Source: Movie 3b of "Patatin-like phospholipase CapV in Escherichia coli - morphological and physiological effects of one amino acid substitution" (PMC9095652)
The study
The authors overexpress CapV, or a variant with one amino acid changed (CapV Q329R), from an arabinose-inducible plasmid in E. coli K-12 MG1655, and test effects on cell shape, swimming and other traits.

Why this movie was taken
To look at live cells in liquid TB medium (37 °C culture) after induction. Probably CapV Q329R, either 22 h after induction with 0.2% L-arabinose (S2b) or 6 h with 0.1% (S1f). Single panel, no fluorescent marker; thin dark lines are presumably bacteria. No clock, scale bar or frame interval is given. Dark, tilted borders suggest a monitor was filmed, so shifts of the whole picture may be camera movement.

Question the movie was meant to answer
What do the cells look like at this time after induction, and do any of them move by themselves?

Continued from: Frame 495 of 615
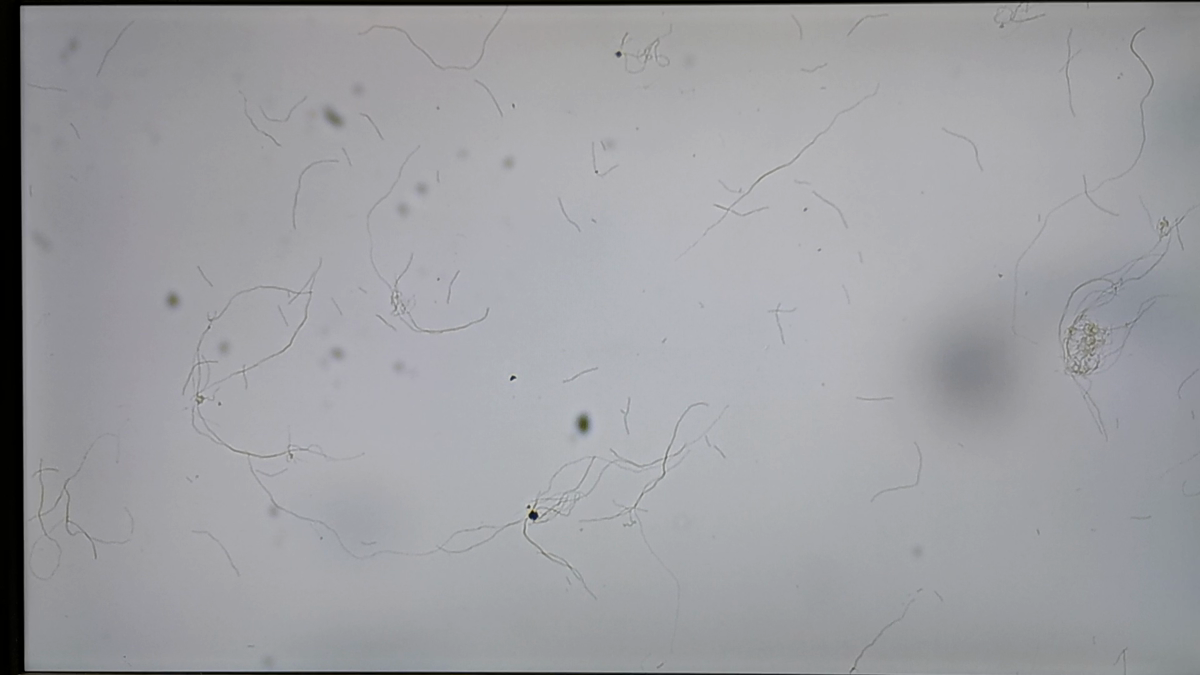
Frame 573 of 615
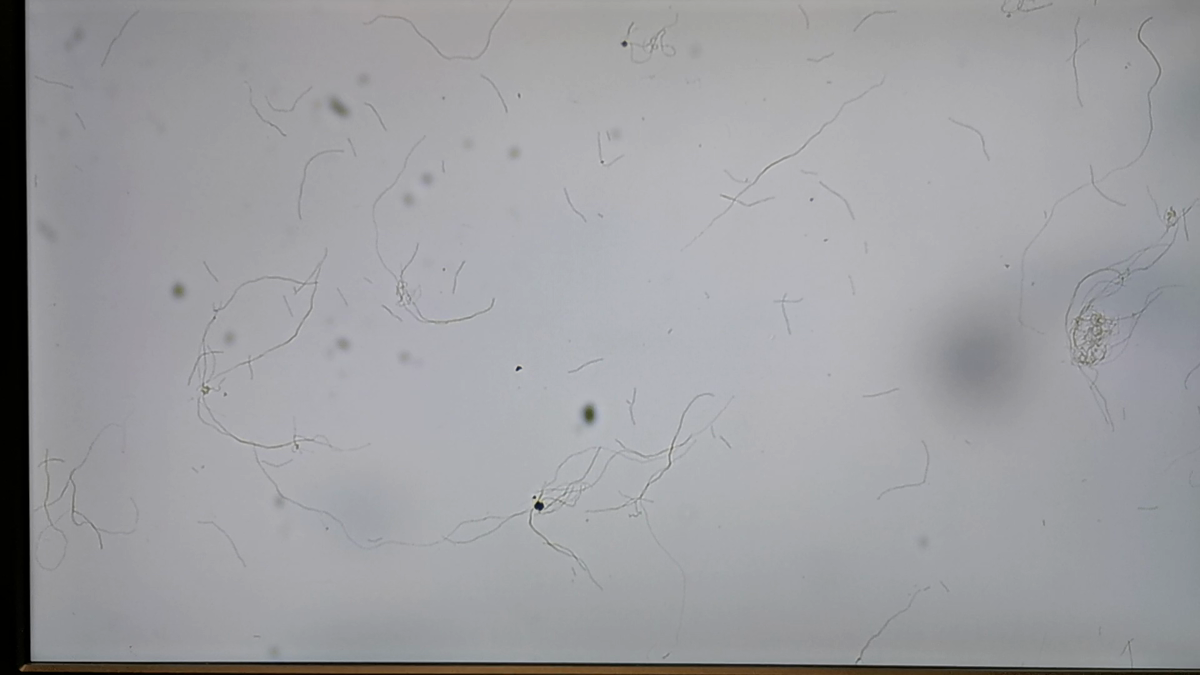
The lone rod near the large out-of-focus spot continues to swing, by about 13 degrees, around its caught end, from roughly level to clearly tilted. The end that swings moves downstream with the other loose cells, while the fixed end does not shift. This is how a passive rod pinned at one pole should behave in weak flow; thermal turning alone would not be expected to go steadily one way.

Most other loose cells drift on by another half to two-thirds of the shortest cells' length, and the bent filament keeps its curve. The filament that had slid past a stationary fragment has almost stopped, although loose cells elsewhere keep moving, so it has probably caught on the glass. The tiny cell inside the loop has come up against a side strand. Loose cells are therefore still being captured by surfaces and by other cells.

No cell swims: at video rate this is two to three seconds, when a swimmer would cross many cell lengths. For the cells still drifting, missing or unpowered flagella remain the likelier explanation. The looped filaments and dense clump hold every crossing, so attachment could explain their stillness.

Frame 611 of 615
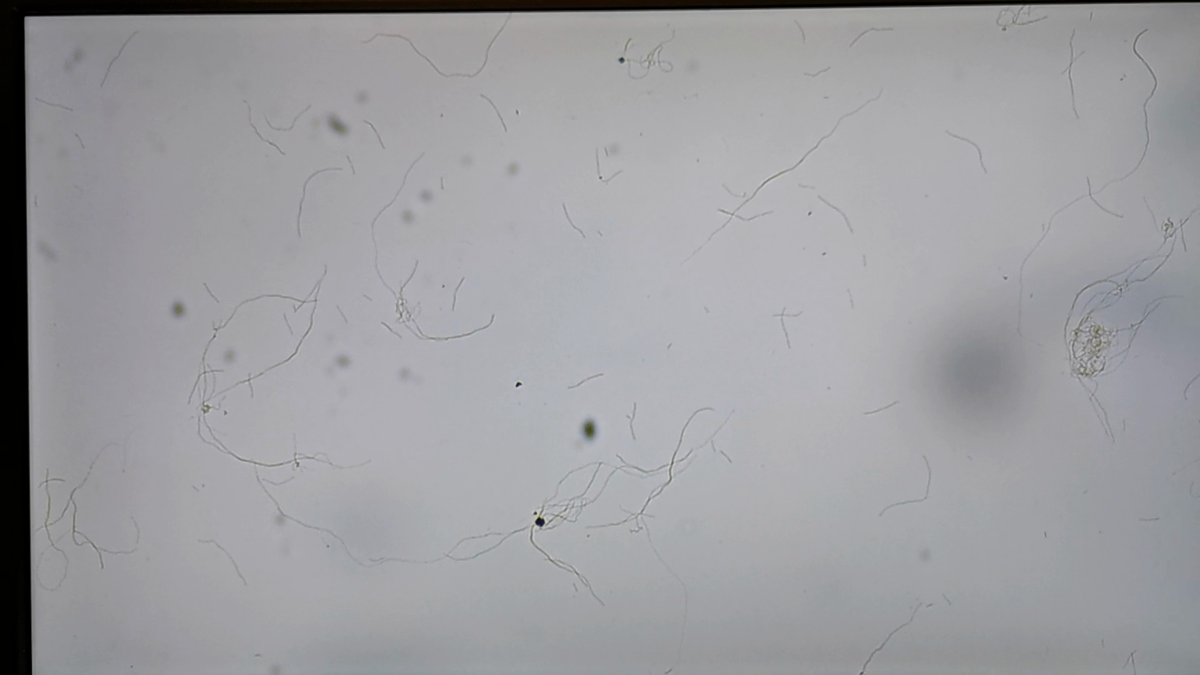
The population ends the movie without swimming, while loose cells are still carried passively. The rod pinned near the large out-of-focus spot turns about 5 degrees more in the same sense, and the bent filament below it slips a little further. A short cell has reached the long strand that links the looped filaments to the dark knot and lies against it. The tiny cell at the loop's side strand and the filament that stopped earlier now hardly move, as if captured.

At video rate this is just over a second. In other work, *E. coli* tethered by a working flagellum usually turn several times per second, so this slow swing looks unpowered, and its steady sense fits weak flow rather than chance thermal rotation.

The looped filaments and dense clump again keep every crossing. The movie therefore shows a mostly filamentous culture with no visible swimming for about twenty seconds if played at video rate. For the drifting cells, adhesion is excluded but flagellar loss, lack of motor power and death are not. Without a matched control, it cannot show that CapV Q329R caused the loss of swimming.

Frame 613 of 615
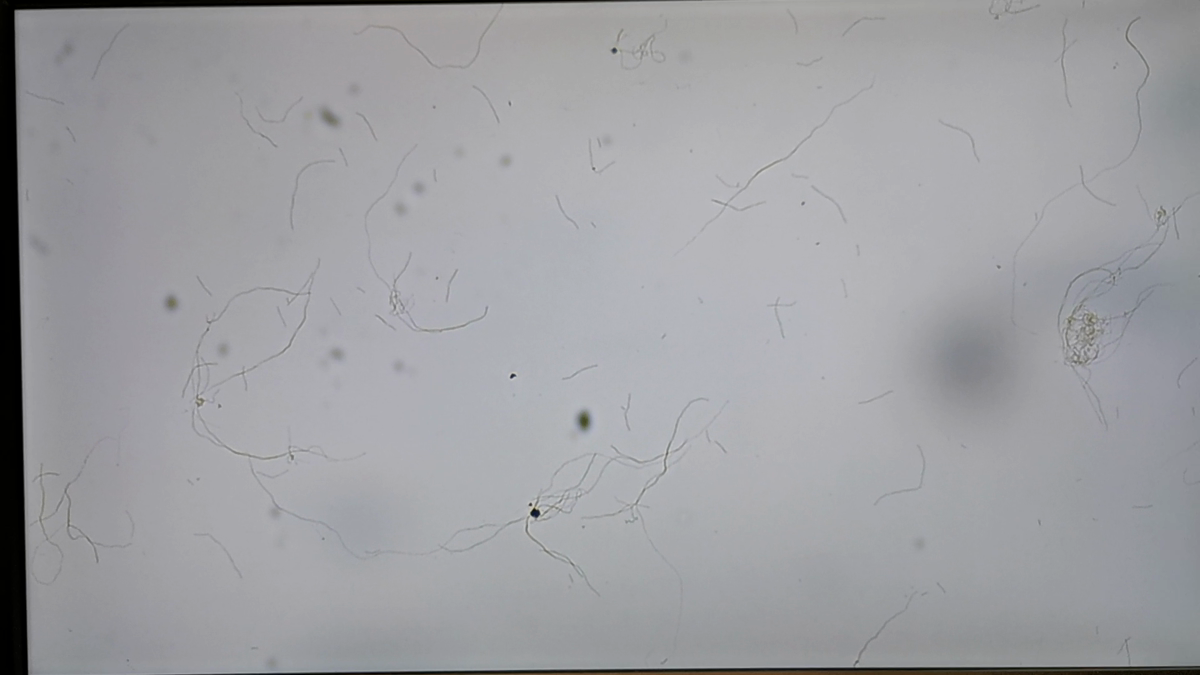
The cells show no change of their own: loops, knots and short rods keep their angles and contacts, and what moves is the whole filmed picture. At video rate this is under a tenth of a second, in which a swimmer at 20 µm/s would cover less than 2 µm, so the interval says little about slow swimming and nothing about growth.

It does test fast rotation. Frames compared a second or more apart could miss a cell spinning several times per second, because it might be caught at a similar angle each time. Over this short step such a cell would swing by tens of degrees, yet the rods around the looped filaments hold their angles, and so does the rod pinned by one end near the large out-of-focus spot. That strengthens the reading of its earlier turn as slow and passive rather than motor-driven. Whether it has flagella at all cannot be seen.

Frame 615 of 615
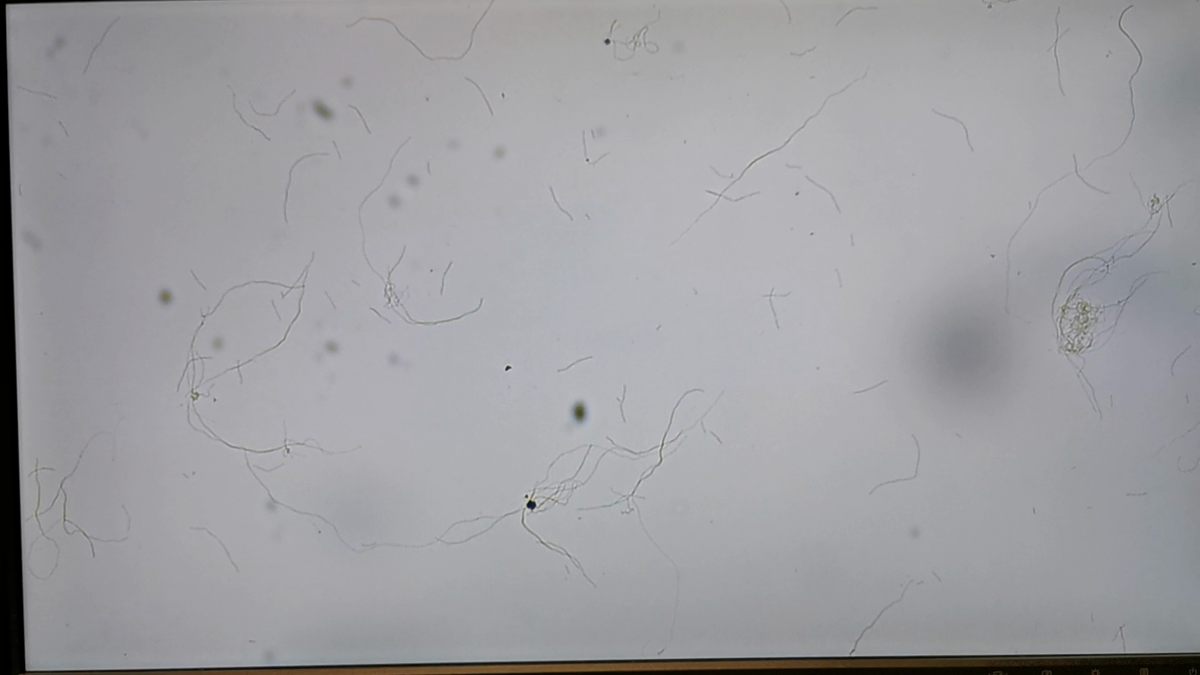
The cells show no change of their own in this last step. The filament loop keeps its outline and its knot, the short rods lying across it keep their angles, and the pinned rod near the large out-of-focus spot holds its tilt once the shared shift of the filmed screen is removed. At video rate this is again under a tenth of a second, so it adds only a second brief check against rapid, motor-driven spinning.

The movie therefore answers its question at the level of the population: after induction the culture mixes short rods with very long filaments, and no cell visibly swims. Elongation has clearly outrun cell separation, probably because division failed under CapV Q329R, but whether septa are missing or cells stay joined in chains is not resolved. Most cells are held in place, probably by adhesion and entanglement, and the loose minority only drifts. Lost flagella, unpowered motors or death could explain why those loose cells do not swim.

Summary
*E. coli* rods normally elongate and then divide at an FtsZ ring. Here elongation has outrun cell separation, probably through CapV Q329R, leaving short rods among very long filaments from frame 1. The movie spans about 20 s if played at video rate, too short to show growth or division. No cell runs, tumbles or spins. Looped filaments and dense clumps keep their shape throughout.

Roughly one in ten of the separate bodies is loose. These cells drift together from the first frames to the last, by several lengths of the shortest cells, at nearly the same speed whether they are tiny fragments or filaments ten times longer. This points to weak flow. The shortest drifting cells also waver in angle by tens of degrees, the long ones hardly at all, as thermal turning predicts. One rod near the large out-of-focus spot drifts until about frame 160, is then caught by its leading end, and swings about 55° around it by frame 615. Two filaments part from long strands they seemed joined to, one by frame 79 and the other between frames 323 and 339. Others arrive at filaments or stop.

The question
The movie answers this partly. Shape is clear: in every frame, short rods mix with filaments many times longer, often bundled or tangled, though unresolved septa leave cell chains possible. Self-driven movement is absent: the held cells do not move, and the loose ones only drift. Two other movies of this paper, showing short cells, contain swimmers heading in all directions, more than ten times faster than the drift here relative to cell size, so swimming is visible in this kind of recording. Their identity is uncertain, so they are not matched controls. Adhesion cannot explain why drifting cells fail to swim; missing or unpowered flagella, or death, remain. The movie cannot attribute either trait to CapV Q329R.

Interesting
1. Loose and held cells lie side by side. Held short rods mostly keep their angle within a few degrees, while drifting cells of the same length turn freely, so the held ones are probably stuck to the glass. The contrast is clear; the adhesin is not. Applying controlled flow, focusing through depth, and comparing a fimbria-deficient (*fimA*) strain would test this.

2. Apparent branches can be contacts. One filament's end slid along a long strand before a gap opened, and a tiny cell crossed a strand of the loop between frames 339 and 495 without moving it. Late breakage at a septum is possible but less likely for the sliding one. Membrane and fluorescent D-amino acid labelling at higher magnification would show whether a shared wall existed beforehand.

3. Several filaments converge on knots, some holding a compact dark body. The drifting cells that reach strands and stop suggest one way clumps could gather cells; they might also start on a particle, on lysed-cell material, or by filaments tangling as they lengthen. The convergence is clear, but its origin is a guess. Time-lapse from induction with a dead-cell stain, with DNase or a strain lacking surface adhesins, could distinguish these.

